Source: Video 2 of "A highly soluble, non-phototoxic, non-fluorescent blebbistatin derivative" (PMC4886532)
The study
The authors made para-aminoblebbistatin, a chemical derivative of the myosin II inhibitor blebbistatin, and compare it with blebbistatin and para-nitroblebbistatin on purified myosins, cultured cells and living zebrafish.

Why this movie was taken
It is part of the tests on different myosin II types, here heart muscle in vivo. Zebrafish 6 days post fertilization were embedded in 1% agarose in E3 medium and filmed before and after incubation in 20 µM inhibitor. Six greyscale panels: columns are blebbistatin (Bleb), para-nitroblebbistatin (NBleb) and para-aminoblebbistatin (AmBleb); the top row is before treatment, the bottom row the same animals after 1 h (Bleb, NBleb) or 3 h (AmBleb). There is no untreated control panel. No fluorescent marker is mentioned for this movie; the strain and microscope are not stated. The heart is not marked in the frames, and the view may differ between before and after. Recorded at about 15 frames per second; the legend says 110 s, but how the file's 261 frames relate to that is unsure. No clock or scale bar.

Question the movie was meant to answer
Does the beating of the heart, in rate or in extent of movement, differ before and after incubation with each compound?

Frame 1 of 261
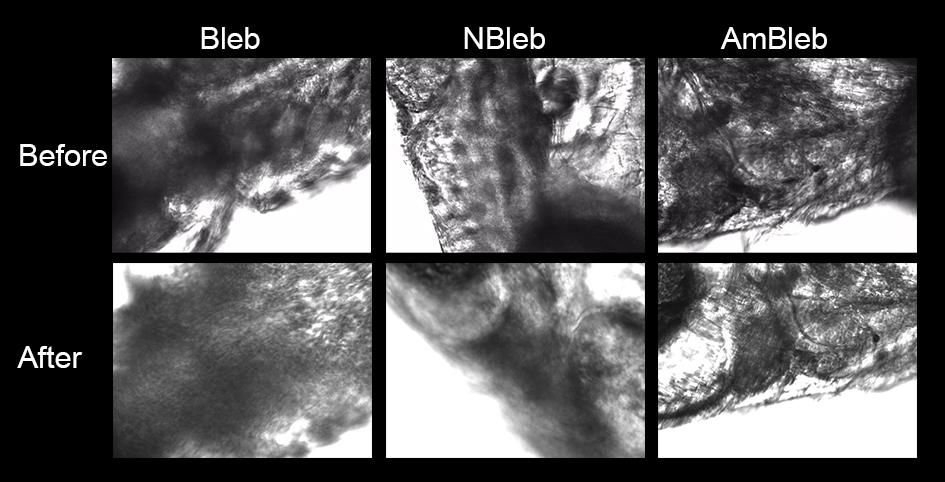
Each panel looks through the body of a living 6-day zebrafish larva, in which the heart should lie ventrally, just behind the head. At this age it is known to be a two-chambered pump: blood enters the thin-walled atrium, passes to the muscular ventricle and leaves through the elastic outflow tract, usually at two to three beats per second. Pacemaker cells set the rate, and each action potential releases calcium that lets cardiac myosin II pull on actin and shorten the chamber walls.

Blebbistatin holds myosin with ADP and phosphate still bound, in a state that grips actin weakly. The derivatives are expected to act similarly, so cardiac inhibition should mainly shrink wall movement. A slower rhythm would be harder to read: it could mean poor health, but in other larvae para-aminoblebbistatin at a higher dose slowed the heart, perhaps because a still chamber no longer stretches its pacemaker (PMC11118826). Larvae this small can survive for some time without circulation because some oxygen diffuses through the skin.

This still shows dense, overlapping tissue, dark where pigment or thickness probably blocks light, but no chamber I can identify with certainty. Contraction cannot be judged until tissue moves between frames. The before and after views differ in region and focus, and the treated blebbistatin and para-nitroblebbistatin panels are hazier, so weak motion there could be missed.

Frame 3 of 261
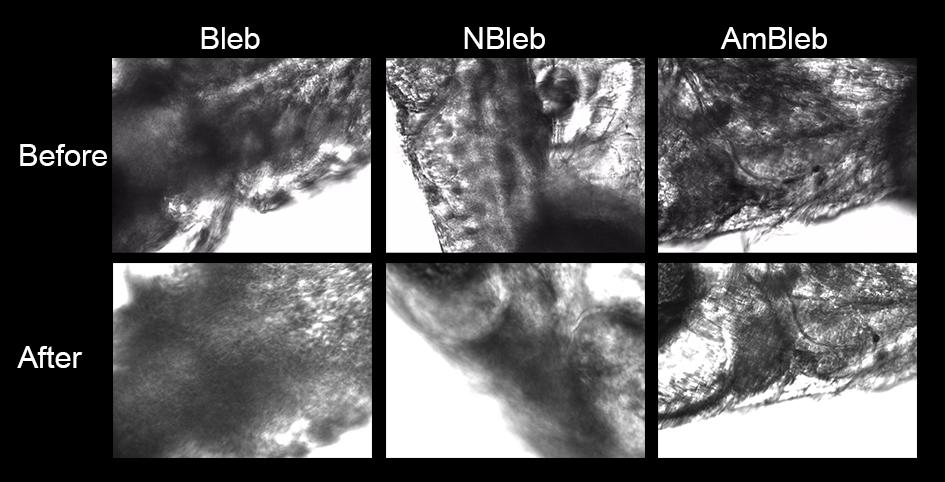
Before treatment, the larvae are probably showing part of a heartbeat. In the animal assigned to para-aminoblebbistatin, the tissue inside the curved boundary changes its pattern while the boundary itself stays put and the small dark spot beside it is tugged only slightly, as expected if a chamber lies within that boundary. In the para-nitroblebbistatin animal, the bright gap just inside the body edge becomes greyer and narrower while the edge itself stays still. That local deformation argues against whole-body drift and fits tissue being moved by a nearby chamber, though breathing or jaw muscles could do the same. The blebbistatin animal changes more subtly, in the pattern deep in the tissue.

The treated animals change far less, but not all are still. The para-aminoblebbistatin animal shifts faintly in just the tissue enclosed by its own curved boundary, and the para-nitroblebbistatin animal changes deep in its hazy trunk. Haze hides anything comparable in the blebbistatin animal. If playback is near real time, two frame steps cover about 0.13 s, only a fraction of a normal beat, so neither rate nor extent can be judged yet.

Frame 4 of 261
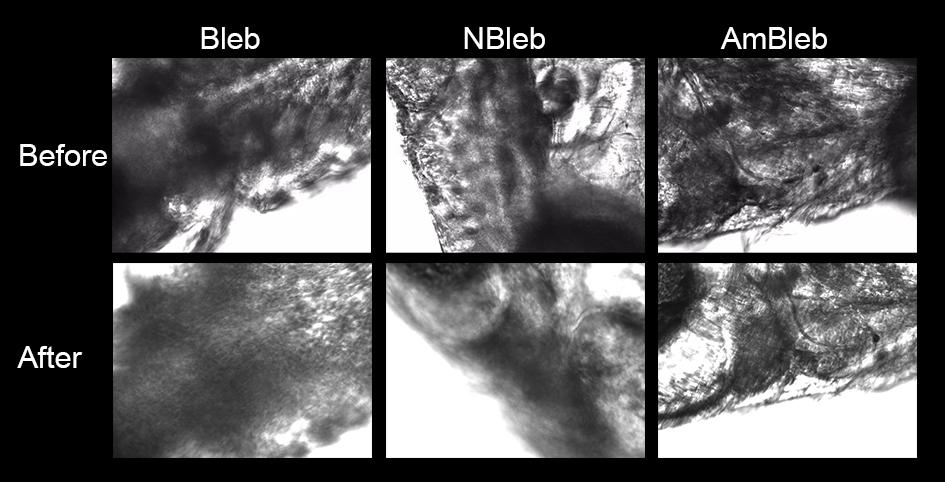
The untreated hearts are probably moving through another part of the same beat. In the animal assigned to para-aminoblebbistatin, the brighter tissue inside the curved boundary changes texture, while the nearby dark spot and the body edge stay almost in place. Such local deformation fits a wall thickening or blood shifting within a chamber, although neither can be resolved. In the para-nitroblebbistatin animal, the gap inside the body edge stays narrow and grey, so the tissue pressing into it has not yet withdrawn. The dark patches deep in the blebbistatin animal also rearrange slightly.

Relaxation requires calcium to be pumped back into stores, myosin to detach from actin and the chamber to refill, so motion should reverse within each beat; one step cannot establish which phase this is.

In the treated animals the change is small but again falls in the same deep tissue rather than across the whole body, including in the blebbistatin larva. That is consistent with weakened contraction rather than arrest, but the interval is too short to show a rhythm.

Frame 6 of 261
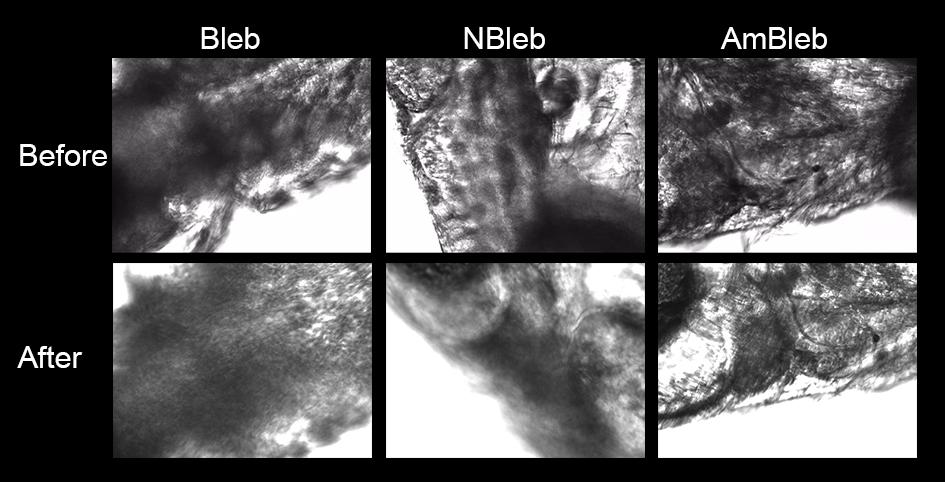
The untreated animal assigned to para-nitroblebbistatin is now recovering from the heart-driven push. A small bright gap reopens between the body edge and the inner tissue, faintly at first and then clearly, while the edge stays almost still. The gap was already narrow at frame 3, so reopening takes about three frames, roughly 0.2 s in real time. Because it has not yet narrowed again, this is less than one whole cycle and gives no beat rate.

If the gap is pericardial fluid, it would widen as a chamber empties and shrinks, and narrow on refilling; a chamber not yet identified leaves that phase assignment a guess. In the untreated para-aminoblebbistatin animal, tissue beside the curved boundary becomes lighter and more granular, consistent with continuing motion.

The treated animals show nothing as large. Faint change continues deep in the para-nitroblebbistatin animal, and is close to the limit of detection in the other two. This suggests weakened motion, though haze and different views limit the comparison.

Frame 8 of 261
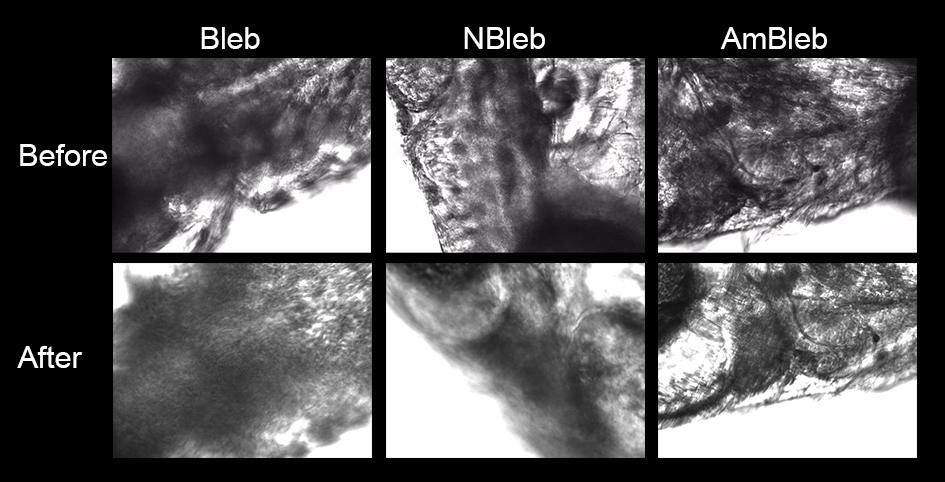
The untreated hearts are completing their first full beat of the movie. In the animal assigned to para-aminoblebbistatin, tissue inside the curved boundary briefly takes on a smoother, rounder profile, then turns granular again. The nearby dark spot stays put, so this is local deformation. A chamber filling and then emptying would do this, but the order of phases is a guess. In the para-nitroblebbistatin animal, the gap inside the body edge stays wide, so the inner tissue is still withdrawn about five frames after it last pressed outward. Its cycle must therefore last longer than five frames.

The treated para-aminoblebbistatin animal offers the most useful comparison, because a similar curved boundary and dark spot are visible in sharp focus. The boundary and spot do not visibly move, but the tissue they enclose flickers faintly and completes about one small cycle over these eight frames. That fits cardiac myosin that still pulls, but can hardly shorten the walls. The other treated animals also go through about one weak cycle deep in their hazy tissue, so none of the three hearts has plainly stopped.

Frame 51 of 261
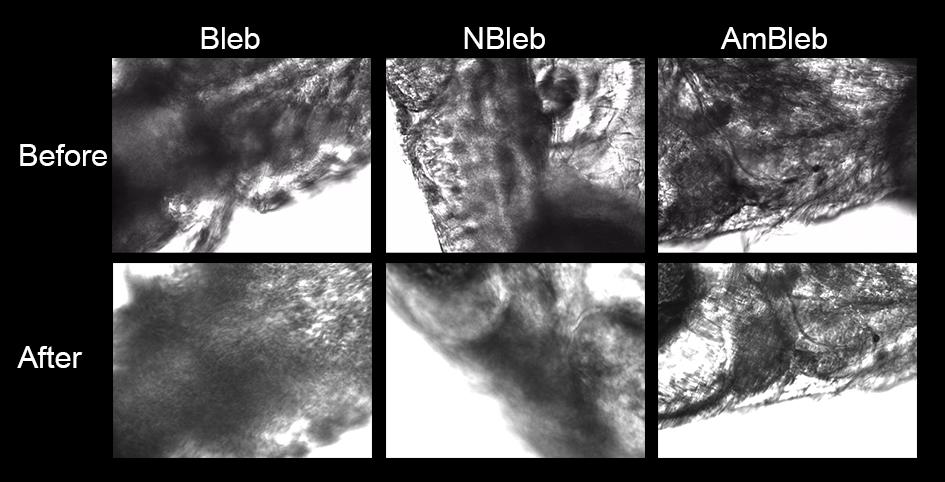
The untreated hearts are still beating in much the same way, so pacemaking and contraction appear steady before exposure. In the animal assigned to para-nitroblebbistatin, tissue inside the body edge abruptly fills the bright gap, then withdraws over the next three or four frames, and closes it again about seven frames after the last closure. That is about 2.2 beats per second, if playback is real time. Closure is briefer than reopening, which could reflect a quick push as the atrium fills the ventricle, but the chamber remains unidentified. The untreated blebbistatin and para-aminoblebbistatin animals also keep deforming locally.

The treated hearts keep beating too, though the motion is easily missed by eye. In the para-aminoblebbistatin animal, the tissue within the curved boundary moves by roughly a tenth of its range before treatment, yet returns regularly every six frames or so, about 2.6 times per second. Pacemaker firing and some coupling to contraction must therefore survive, and myosin block shrinks the stroke rather than stopping the rhythm. The blebbistatin and para-nitroblebbistatin animals also move rhythmically, and by more, deep in the haze.

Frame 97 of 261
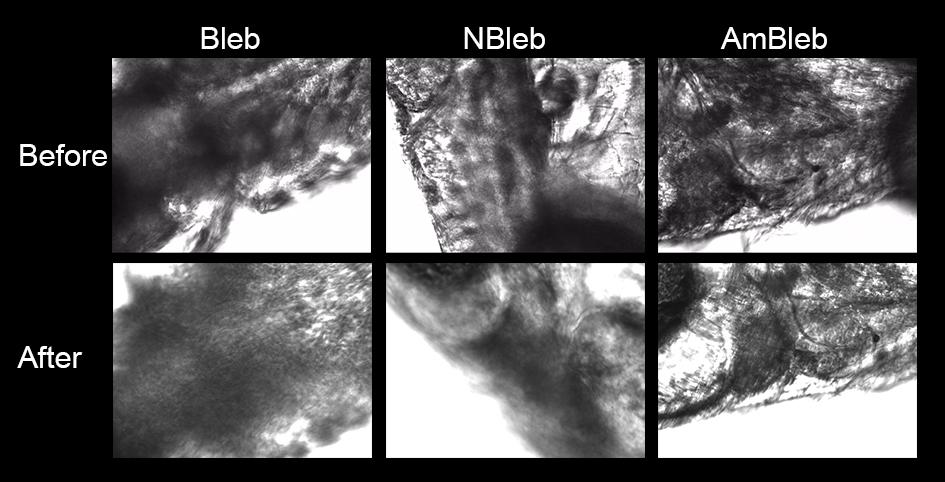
The untreated hearts keep beating with no visible loss of rhythm or extent, so contraction appears stable about three seconds on, if playback is real time. In the animal assigned to para-nitroblebbistatin, inner tissue fills the gap within one or two frames, then withdraws over about three, with the cycle still lasting about seven frames. The quick push and slower return therefore hold across beats, although this cannot say which chamber is filling. In the untreated blebbistatin animal, faint curved outlines sharpen and fade deep in the tissue, possibly a chamber wall. The curved boundary in the untreated para-aminoblebbistatin animal again frames a smoother, rounder profile.

The treated hearts hold their own steady rhythms over the same stretch. The para-aminoblebbistatin heart completes about eight tiny cycles since the last note, against about six in the same animal before treatment, so its rate has not fallen although its movement has. Most of its myosin is probably held in the weakly actin-bound state, leaving too few force-producing heads to move the walls far. Without an untreated animal held equally long, warming, stress or time in agarose could also have shifted the rate.

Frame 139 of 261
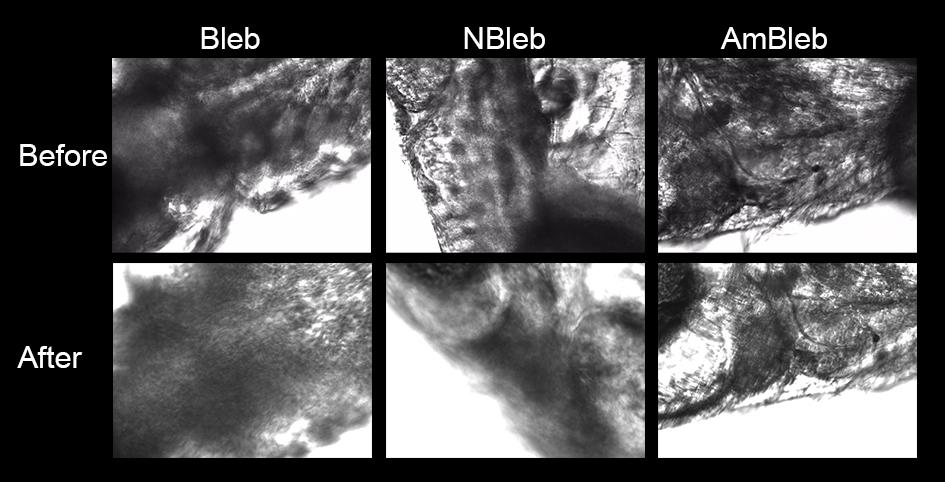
The untreated hearts still beat with similar extent and rhythm, so excitation, calcium cycling and myosin force production probably remain steady. In the animal assigned to para-nitroblebbistatin, inner tissue fills the wide gap within one or two frames, then withdraws over the next two or three, after which the gap stays open until the next push seven frames after the last. The whole animal also slides very slowly in its mount, by less than the heart moves it in one beat, which does not affect the rhythm. If the 261 frames instead span the full 110 s, real beats could be undersampled and the rates false, but all six recordings would then have to fall by chance into the normal range.

The treated hearts also continue, with no further decline or recovery. In the sharp para-aminoblebbistatin view, residual contraction is weak but regular, which fits steady partial inhibition of myosin and argues against electrical arrest. The para-nitroblebbistatin heart moves its hazy surroundings more clearly, at about two beats per second. With the larvae in haze or differently placed, the extents for the other two compounds cannot be ranked against it.

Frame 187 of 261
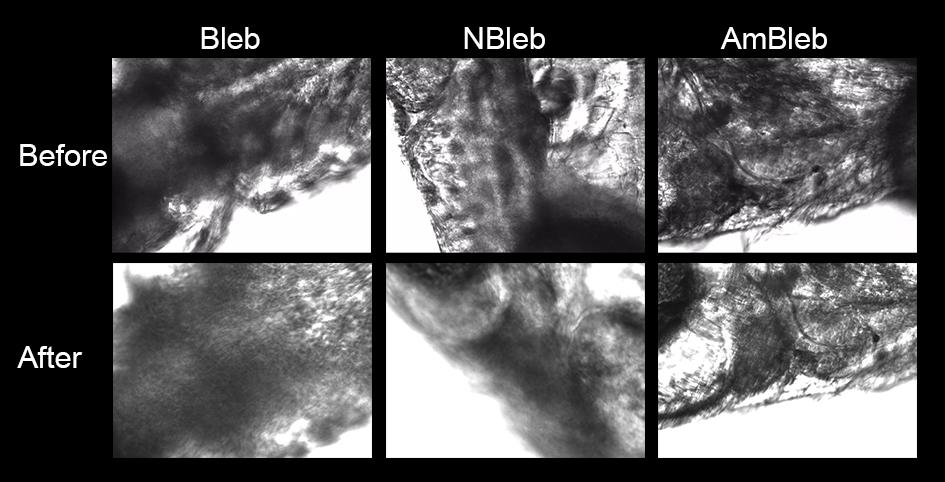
The untreated hearts keep beating with no visible loss of extent, so contraction appears sustained in all three animals before exposure. In the animal assigned to para-nitroblebbistatin, inner tissue loses its granular detail as it pushes into the gap, probably because it is moving fastest then. The gap is narrowest for about one frame, reopens over two or three, and stays wide until the next closure. The cycle here is about seven frames, as before; real-time playback gives roughly two beats per second, ordinary for this age.

The treated hearts repeat their small movements with no gradual recovery or fading. For para-aminoblebbistatin, the weak motion stays confined to the tissue inside the curved boundary, while the surrounding tissue is still. That fits a chamber that is still excited but whose myosin is mostly held in its weakly actin-bound state throughout. Residual blood movement or breathing could contribute to such small motion, but its place within the boundary, where the untreated animal also moves most, favours the heart.

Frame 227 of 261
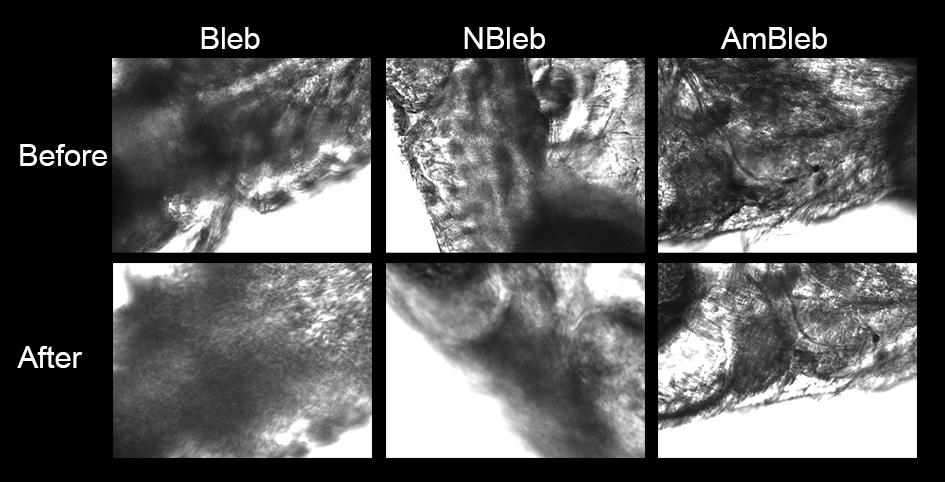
The untreated hearts keep beating to a similar extent, with no sign of fatigue since the previous frame. In the animal assigned to para-nitroblebbistatin, the inner tissue blurs just before it fills the gap, then streaks as it pulls back. This fits fast wall movement, although tissue leaving focus would look similar. The gap closes every seven frames and is narrowest for about one, then takes three or four to reopen fully, so the push remains quicker than the return. Tissue beside the curved boundary in the untreated para-aminoblebbistatin animal still changes contour and contrast beside a nearly fixed dark spot.

The treated hearts do not change either: each keeps a regular rhythm. Contraction is present but very weak in the sharp para-aminoblebbistatin view, and less clearly reduced in the other two animals. Because blebbistatin is known to inhibit skeletal myosin too, body and jaw muscles are probably weakened as well, which makes breathing movements a less likely source of the remaining rhythm. It also means that the weak stroke alone cannot show that the block is specific to the heart.

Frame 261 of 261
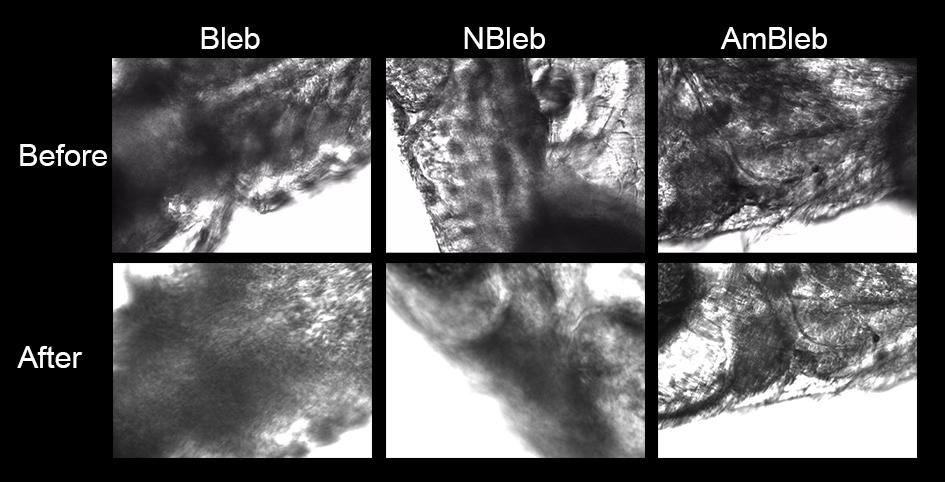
The untreated hearts beat to the end with no visible loss of extent. In the animal assigned to para-nitroblebbistatin, inner tissue moves into the gap over about two frames, then withdraws over about three, and the closures are again seven frames apart. If the gap is pericardial fluid, this fits quick filling of a neighbouring chamber followed by slower emptying, but a chamber pushed aside by its neighbour would look the same. The baseline rate is about 2.2 beats per second in real time. Tissue beside the curved boundary in the untreated para-aminoblebbistatin animal also still deforms.

The treated hearts beat to the end as well. The clearest difference is in extent of movement, best supported for para-aminoblebbistatin, whose chamber region moves about a tenth as far as before. Its rate, about 2.6 per second, is not reduced, so electrical arrest can be set aside and partial block of cardiac myosin is the likely explanation. General toxicity or decline while mounted could still weaken the stroke. In the other two animals rhythmic motion plainly persists after 1 h, and haze prevents a fair comparison of its extent.

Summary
Pacemaker cells in the larval heart trigger action potentials. These release calcium, which lets cardiac myosin II pull on actin, so the chamber walls shorten and then relax and refill. Before treatment, a confined patch of tissue deforms rhythmically in all three animals, most subtly to the eye in the blebbistatin animal. The chambers themselves are never identified with certainty.

The untreated animals cycle every 8.1 (blebbistatin), 6.8 (para-nitroblebbistatin) and 7.4 frames (para-aminoblebbistatin), about 31, 36 and 34 cycles in the movie. At 15 frames per second these are 1.9, 2.2 and 2.0 beats per second, low to ordinary for this age. If the file spans 110 s the rates could be artefacts of undersampling. That is unlikely, because all six recordings fall between 1.9 and 2.6 per second; the file is probably a 17 s excerpt.

The treated hearts have not stopped. Each keeps a regular rhythm throughout, at 2.4, 2.0 and 2.6 beats per second in the same order. In the para-aminoblebbistatin animal the movement is so small that it escapes the eye, consistent with cardiac myosin that can barely shorten the walls.

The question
The movie largely answers this. Rate does not fall consistently: it is higher after blebbistatin (1.9 to 2.4) and para-aminoblebbistatin (2.0 to 2.6), and slightly lower after para-nitroblebbistatin (2.2 to 2.0). Extent falls strongly with para-aminoblebbistatin, where tissue inside the same curved boundary moves about a tenth as far after 3 h. This is the best comparison, because both views are sharp and show the same landmarks. After 1 h of blebbistatin or para-nitroblebbistatin, rhythmic movement plainly persists. Its contrast is several times lower, but haze and changed views could account for that, so the reduction cannot be measured fairly. Potency cannot be ranked, partly because incubation times differ. With one animal per compound and no untreated animal held equally long, mounting decline, temperature or toxicity could contribute to changes in rate or extent. Electrical arrest is excluded as long as the residual motion comes from the heart.

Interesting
First, para-aminoblebbistatin separates stroke from rhythm. The treated heart moves very little, yet its beat interval varies by only about 1%, without a skipped beat. Excitation probably continues while myosin is mostly blocked. Other work found slowing when a higher dose almost abolished contraction in younger larvae (PMC11118826), so the faster rate here is unexpected; a stress response to poor output is a guess. Calcium or voltage imaging with vehicle controls and washout would test it.

Second, the untreated para-nitroblebbistatin cycle is asymmetric: inner tissue fills the gap inside the body edge in about two frames and withdraws over three or four. Rapid filling or a push from a neighbouring chamber could produce this. The asymmetry is fairly certain, its phase is not. Labelled heart muscle filmed above 100 frames per second would assign it.

Third, heart and body muscle may differ in sensitivity or exposure. In the companion escape test, after 1 h at the same dose, the untreated larva curls sharply when tapped, those in blebbistatin or para-nitroblebbistatin hardly move and the one in para-aminoblebbistatin bends only slightly. Here, hearts exposed to the first two for 1 h still beat rhythmically. Different animals and a hazy view make this a suggestion; dose series on both muscles in the same larvae would test it.

